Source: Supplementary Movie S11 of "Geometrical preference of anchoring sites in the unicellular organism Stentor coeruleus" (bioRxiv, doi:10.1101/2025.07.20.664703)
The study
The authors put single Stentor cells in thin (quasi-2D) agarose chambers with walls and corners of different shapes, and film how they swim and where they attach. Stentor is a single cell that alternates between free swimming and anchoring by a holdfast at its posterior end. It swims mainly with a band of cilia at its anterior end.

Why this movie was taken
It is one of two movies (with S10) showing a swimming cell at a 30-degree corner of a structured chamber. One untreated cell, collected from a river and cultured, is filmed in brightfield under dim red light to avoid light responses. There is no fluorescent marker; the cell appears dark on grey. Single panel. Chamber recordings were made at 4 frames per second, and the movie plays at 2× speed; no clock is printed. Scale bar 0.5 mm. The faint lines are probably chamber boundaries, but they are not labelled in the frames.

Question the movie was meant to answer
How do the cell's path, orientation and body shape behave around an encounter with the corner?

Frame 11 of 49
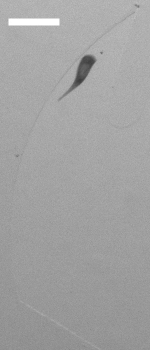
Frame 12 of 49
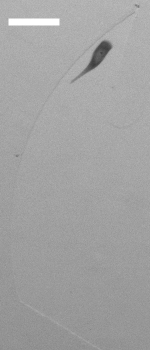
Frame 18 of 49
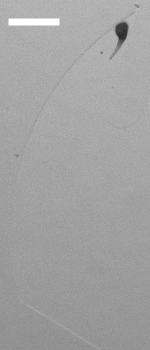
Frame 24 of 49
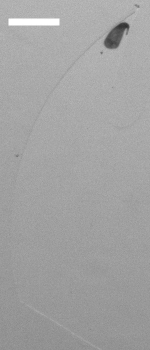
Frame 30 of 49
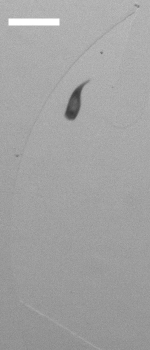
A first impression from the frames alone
Head-first escape from the corner by an apparent out-of-plane somersault. Seen: the front stalls near both walls and the tail swings away from the curved wall. The broad part then becomes nearly round and very dark (about frame 20) and emerges beside the tail on the curved-wall side, pointing out by frame 24. No backward travel or whole-cell twitch is visible. The round, small, dark stage looks like a broad body seen nearly end-on, so part of the turn probably passes through the chamber depth instead of staying in plane. The tail swing comes first and may clear room for the anterior. Known from the earlier notes: the S10 cell backed slowly out of the same corner, so this is a second escape mode. Whether the fold is active bending (one-sided myoneme shortening) or buckling under ciliary thrust is not settled. The background does not mention such a fold.

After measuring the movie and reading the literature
Stentor folds and flips out of a corner
One Stentor cell stuck head-first in sharp corners turned end over end and left head-first, apparently by tipping its broad body up through the depth of the thin chamber, three times in one recording, and a second recording holds one similar but blurry turn.

First the limits. There is no side view, so motion through the depth is inferred. And the apparent repeats in S1 and S7 are not independent: matching tracks shows that S11 and S7 are excerpts of the S1 recording (rms 1.8 and 2.3 px). The clear evidence is one cell with three reversals, plus one low-resolution event in S9.

What is seen is solid. The cell swims into a sharp corner and its front stops, with no retreat, while the tail tip keeps moving toward the corner. The broad body shrinks from about 37 to 18 px, becomes round and dark, and lengthens again pointing the other way with the tail hooked behind. The early swing is of the whole cell and leads by only 1-3 frames. Frames 14-27 last about 3.3 s at 4 fps; the labels of Fig. S11B imply 5.4 s, and the two do not agree.

Contraction alone does not explain the round stage: the tail is still extended, the outline is smaller than a sphere of the same volume, and length returns within a few frames with reversed polarity. A steeply tilted or curled body fits. The chamber is 0.3 mm thick and the broad body about 0.35 mm long, so a straight body could not stand fully upright. The cell does shorten by about 15% across the fold and 30% by the end, in line with the authors' 'contracted'; both things happen.

The same cell later repeats the turn in the same corner (S1 256-277) and in another (S7). An area-and-darkness criterion finds seven unique events over four recordings; four reverse and three, all marginal, do not, so it is not a perfect marker. S10 backs out and turns in plane without it. S2 makes an in-plane hairpin and recovers its shape, so a fold does not by itself trigger the transition.

Flip and retreat are not two clean modes: the S7 turn follows a slow retreat, the S11 turn does not. Whether bending is active or thrust-driven is untested.

The paper prints the pose as 'collision' in Fig. S11B and maps backward swimming in Fig. S3, but I found no description of a flip. The nearest opened paper is the Paramecium somersault (PMC4541324). What is left is a Stentor case in a corner, from one cell, and a caution that length measured from above can mistake tilting for contraction.

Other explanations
1. Contraction and re-extension as sole cause of the round stage, about 6%. For: legend 'contracted'; bent length falls 59 to 50 to 41 px. Against: tail out at f17-19; an f13-volume sphere would show about 319 px against 241-257 observed; body back to 35 px, reversed, within a few frames. A partial contraction alongside the flip is likely.
2. In-plane hairpin, about 8%. For: S2 200-212 is one. Against: S2 darkens little (maximum 121 to 134) and both arms stay visible.
3. Fold with the body overlapping the tail root, using depth only for overlap, about 5%. It explains part of the dark patch at f21-24 but not f18-20, when the tail lies outside the body outline.
4. Artefact, about 1%: steady background, sharp walls, no repeated frames.

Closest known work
Nearest, opened: PMC4541324 (passages read), 'Somersault of Paramecium in extremely confined environments'. Same: a confined ciliate touching both walls bends its own body and reverses head-first. Different: mid-body bow in channels narrower than the cell, 80 um high. Left as new: a Stentor case in a corner, with an apparent pitch through depth and a hinge at the body-tail junction.
PMC9663998 (passages read): same group, Stentor in 0.3 mm deep gel chambers; back-and-forth and backward swimming, and 'bending behavior' during adhesion; no flip in those passages.
PMC5832702 (not opened; abstract start): Tetrahymena leaving a wedge dead end largely by hydrodynamics.
PMC4052044 (not opened; abstract start): Paramecium backing from a dead-end capillary; resembles the S10 back-out.

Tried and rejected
My first count treated S1 and S7 as repeats; the track match shows they are the same cell and events, so that claim is withdrawn. My first time base (0.42 s/frame) is replaced by about 0.25 s, with the conflict stated. S10 does not match S1 (rms 23 px) although the frame looks like the same chamber, so whether it is the same cell is unknown. S9 did not match S1 or S2. S1 502-616 round poses near the anchoring corner had unreadable polarity and were not counted. S1 and S2 carry a drawn wall line and S1 is sampled every third frame, which may affect the marginal detections.

